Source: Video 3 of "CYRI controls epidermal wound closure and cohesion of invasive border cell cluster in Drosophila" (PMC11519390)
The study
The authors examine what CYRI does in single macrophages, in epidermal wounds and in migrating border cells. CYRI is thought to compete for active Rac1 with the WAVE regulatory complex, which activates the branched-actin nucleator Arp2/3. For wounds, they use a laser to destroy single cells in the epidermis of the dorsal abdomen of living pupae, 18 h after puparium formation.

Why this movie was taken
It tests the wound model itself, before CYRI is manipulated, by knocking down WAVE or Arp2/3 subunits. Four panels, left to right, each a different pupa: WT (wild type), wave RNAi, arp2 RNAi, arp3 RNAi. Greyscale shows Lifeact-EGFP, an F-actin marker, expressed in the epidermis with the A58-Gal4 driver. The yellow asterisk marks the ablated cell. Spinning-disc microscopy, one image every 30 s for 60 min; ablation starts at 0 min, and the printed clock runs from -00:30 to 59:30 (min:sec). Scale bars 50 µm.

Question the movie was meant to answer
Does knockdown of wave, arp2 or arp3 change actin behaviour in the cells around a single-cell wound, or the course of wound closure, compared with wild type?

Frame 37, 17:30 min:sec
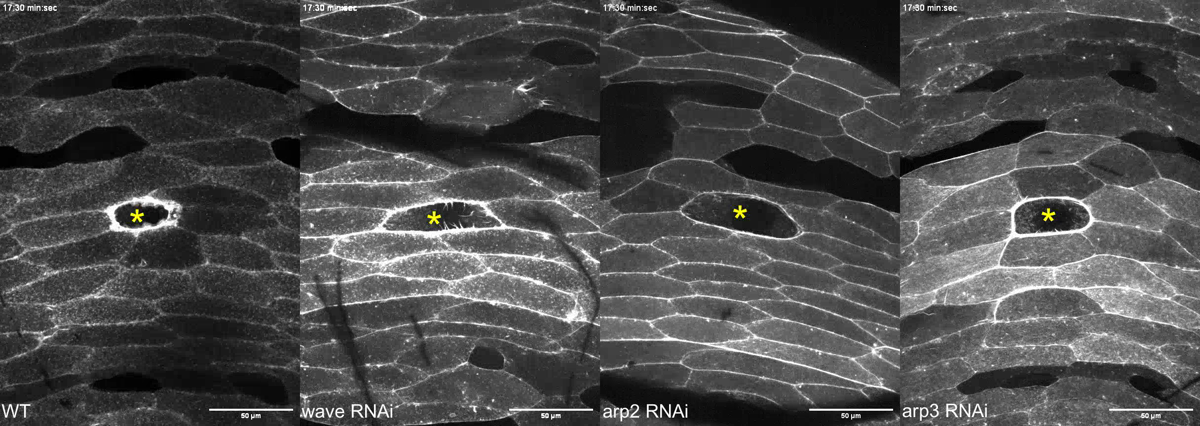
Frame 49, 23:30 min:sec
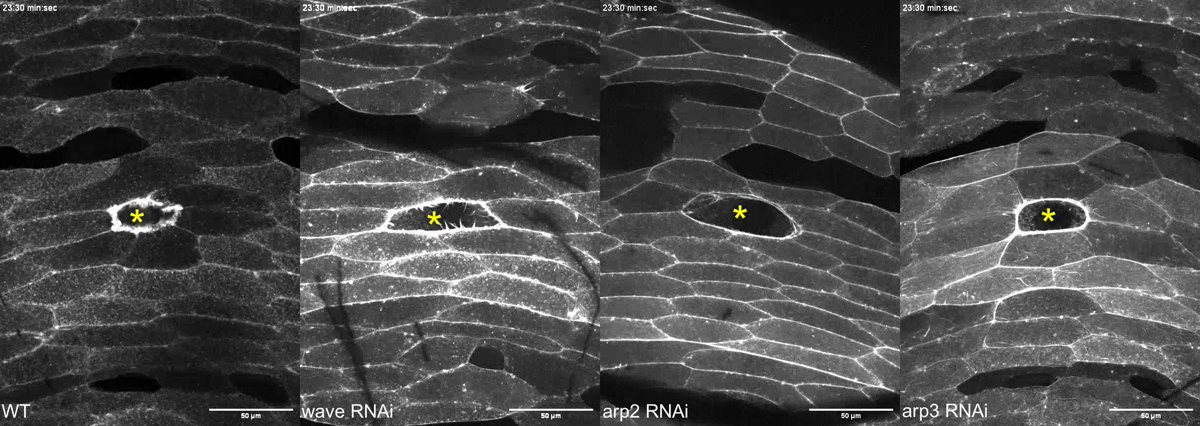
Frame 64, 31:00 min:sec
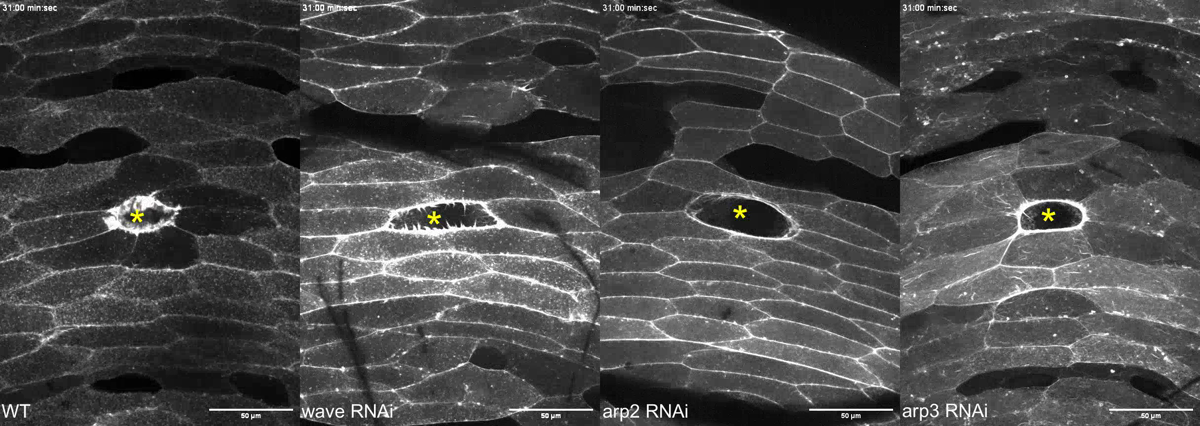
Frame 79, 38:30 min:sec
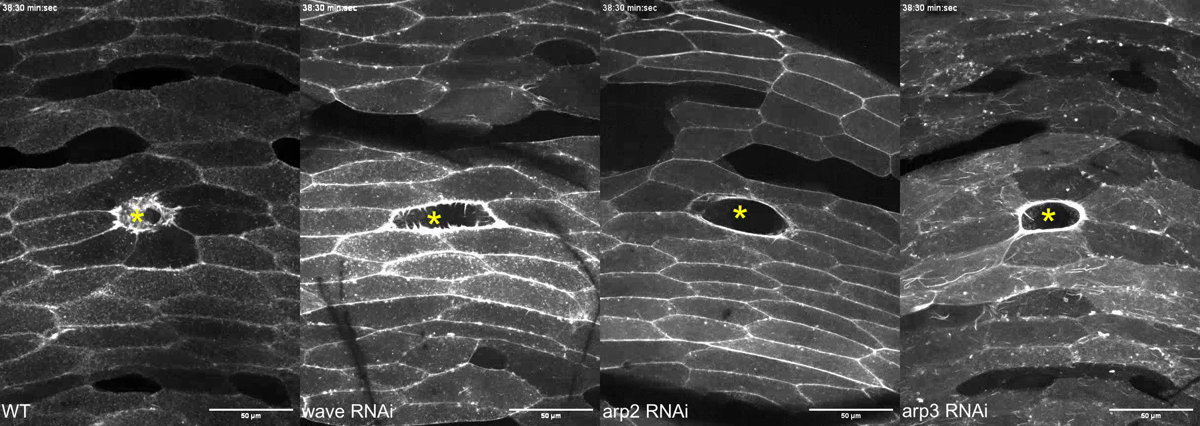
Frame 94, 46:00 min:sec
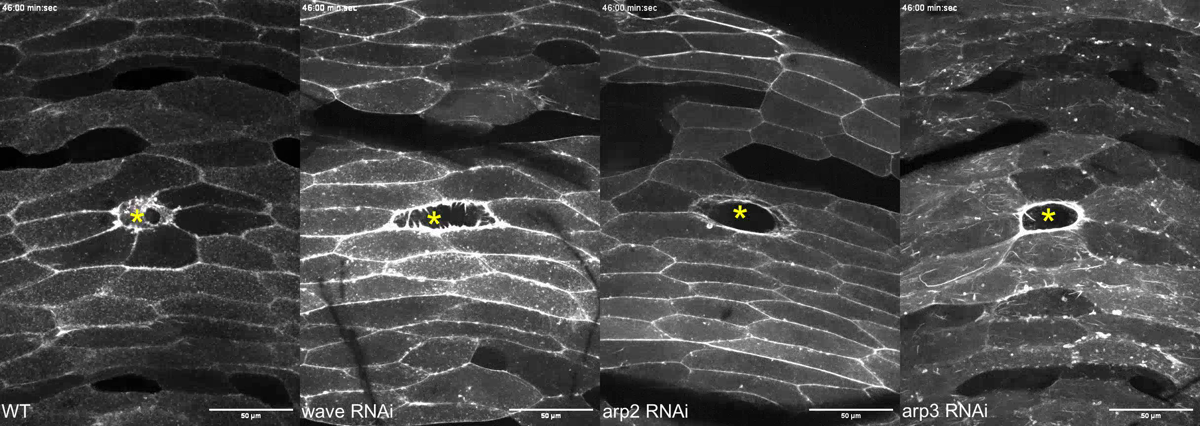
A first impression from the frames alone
Reducing WAVE gives a comb of long spikes, whereas reducing Arp2 or Arp3 gives smooth edges. Seen: wave RNAi neighbours send many side-by-side spikes into the gap from both edges, and these join into bridges near both ends. Arp2 and arp3 RNAi wounds stay smooth-rimmed and round up. Established: WAVE acts upstream of Arp2/3, so a simple linear pathway predicts similar phenotypes. Inference: residual or differently activated Arp2/3 (for example through WASp), or formin/Ena bundles that need some Arp2/3 network to grow from, may build the spikes. Without WAVE the edge may close by zipping rather than by sheet-like protrusion or cable contraction. Unequal knockdown is a serious alternative.

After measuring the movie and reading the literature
Lowering WAVE leaves wound edges bristling with spikes
In the one fly pupa shown with reduced WAVE, the cells around a single-cell wound grow a lasting row of thin actin spikes that bridge its corners, while neither of the two pupae with reduced Arp2 or Arp3 keeps such a row, although the arp3 one grows a short, passing fringe.

The cause cannot be tested here: there is one wound per genotype, one RNAi line per gene, and no knockdown level in what I read. The only indirect check, CYRI overexpression, gave no comb.

When one cell of the pupal epidermis is killed, wild-type neighbours push broad actin sheets into the gap and then draw the edge in. The paper lowers WAVE, which switches on Arp2/3, or Arp2/3 itself, and treats the three knockdowns as one defect: lost lamellipodia, later compensated by a purse string. The wounds displayed do not look alike.

In the single wave RNAi wound, thin spikes are present by frame 10, line both edges by frame 24 and form a dense comb through frame 94; spikes then bridge both corners. About 2 um inside the gap I count 13-17 peaks at frames 49-94, against 2-4 in arp2 and 3-5 in arp3 RNAi. Along the lower edge, 3 um in, wave has 8-13 and arp3 1-3. Spikes persist for many minutes, and new ones arise while the gap shrinks, which argues against recoil fibres. So a lasting comb is seen in 1 of 1 wave wound and 0 of 2 Arp2/3 wounds.

Some measurements narrow this. Between 07:00 and 17:30 the arp3 lower edge carries a fringe as dense as wave's, but short; it vanishes into a thick rim. The arp2 wound develops a double contour. At 7 um depth the counts overlap. Wild type overlaps wave in peak density and solidity and is distinguished only by eye, as sheets. The wave count falls to 7 by frames 109-121.

Spiky edges are the known state of fly cells without WAVE complex function, and Ena moves to filopodia-like tips when it cannot bind Abi. Fly neurons have fewer filopodia without Arp2/3, and mouse cells without the WAVE complex keep an N-WASP route. Against a general rule, Arp3-null fibroblasts make more filopodia. Unequal knockdown and wound-to-wound variation remain open; similar mean loss of lamellipodial area argues only against outright failure. Zipping is overstated: just the corners bridge, and 56% of the frame-24 gap is open at the end.

Fig. 4C displays the comb, but text and plots neither mention nor measure it. The nearest result, from the same laboratory and wound model, is swip-1 mutants with smaller sheets and unstable spike-like filopodia. What is left is an unremarked difference of a familiar kind in three wounds. Scoring spike length and lifetime in the paper's 15-16 wounds per genotype would be the cheapest test.

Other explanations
1. Unequal or incomplete knockdown, or line and timing differences (about 25%). For: wave line from NIG-FLY, arp2 and arp3 from VDRC; no knockdown level in the passages I read; the arp3 fringe looks like a shorter, earlier version. Against: mean lamellipodial area is similarly reduced in all three (Fig. 4F), so total failure of one knockdown is unlikely.
2. Individual wound difference in shape, brightness or tension (about 20%). For: 1 wound per genotype; the wave wound is a long strip with close facing edges, and its panel is the brightest. Against: large contrast at 3-4 um depth in late frames. Whether these wounds typify the paper's 15-16 per genotype is not known.
3. Retraction fibres or remnants of the killed cell (about 5%). For: spikes begin soon after ablation and texture lies in the gap. Against: new spikes appear at frames 30-60, when the gap is shrinking (1997 px at frame 30, 1703 at 64) and the lower rim moves slightly inward.
Add-on claim, zipping instead of sheet or cable closure: weak. Only 2 corners bridge; 56% of the frame-24 gap area is still open at frame 121 (1128 of 2011 px), more than in arp2 (1172 of 3236) or arp3 (883 of 2604). Fig. 4F' shows no genotype difference from WT at 60 min.

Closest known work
Nearest: PMC9076686 (opened): same lab and wound model; swip-1 mutants have smaller sheets and 'more prominent irregular, highly unstable spike-like filopodia'. Same: losing a lamellipodial factor turns sheets into spikes at the wound edge. Left as new: the spikes with WAVE reduced are long-lived and bridge corners (1 wound), and differ from the 2 Arp2/3 wounds.
PMC4165403 (opened): WAVE knockdown removes lamellipodia in fly macrophages; abi loss is spiky; Ena at filopodia-like tips when unbound from Abi. Differs: single cells.
PMC3065487 (opened): fly neurons have fewer filopodia without Arp2/3. Differs: neurons; no SCAR versus Arp2/3 contrast in what I read.
PMC9511706 (opened): cells without WRC can form Arp2/3 networks; the Cdc42-driven ones need N-WASP. Differs: sheets, mouse lines.
PMC7882613 (opened): Arp3 loss gives more filopodia, the opposite direction.
PMC1474932 (tried, not in open collection). Lehne and Bogdan 2023, cited by the source, was not found in my search.

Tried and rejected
Closing-minus-mask spike area: threshold dependent, scored gap texture in early arp3 and missed late wave, so not relied on. First segmentation gave no usable outline. Peak counts at 7 um depth do not separate panels. Repeated-frame and saturation checks found nothing that explains the comb. Retraction fibres rejected as the main cause. CYRI-WT overexpression as an indirect WAVE-lowering test did not give the comb. Searches for WAVE versus Arp2/3 wound-edge filopodia found no direct match.

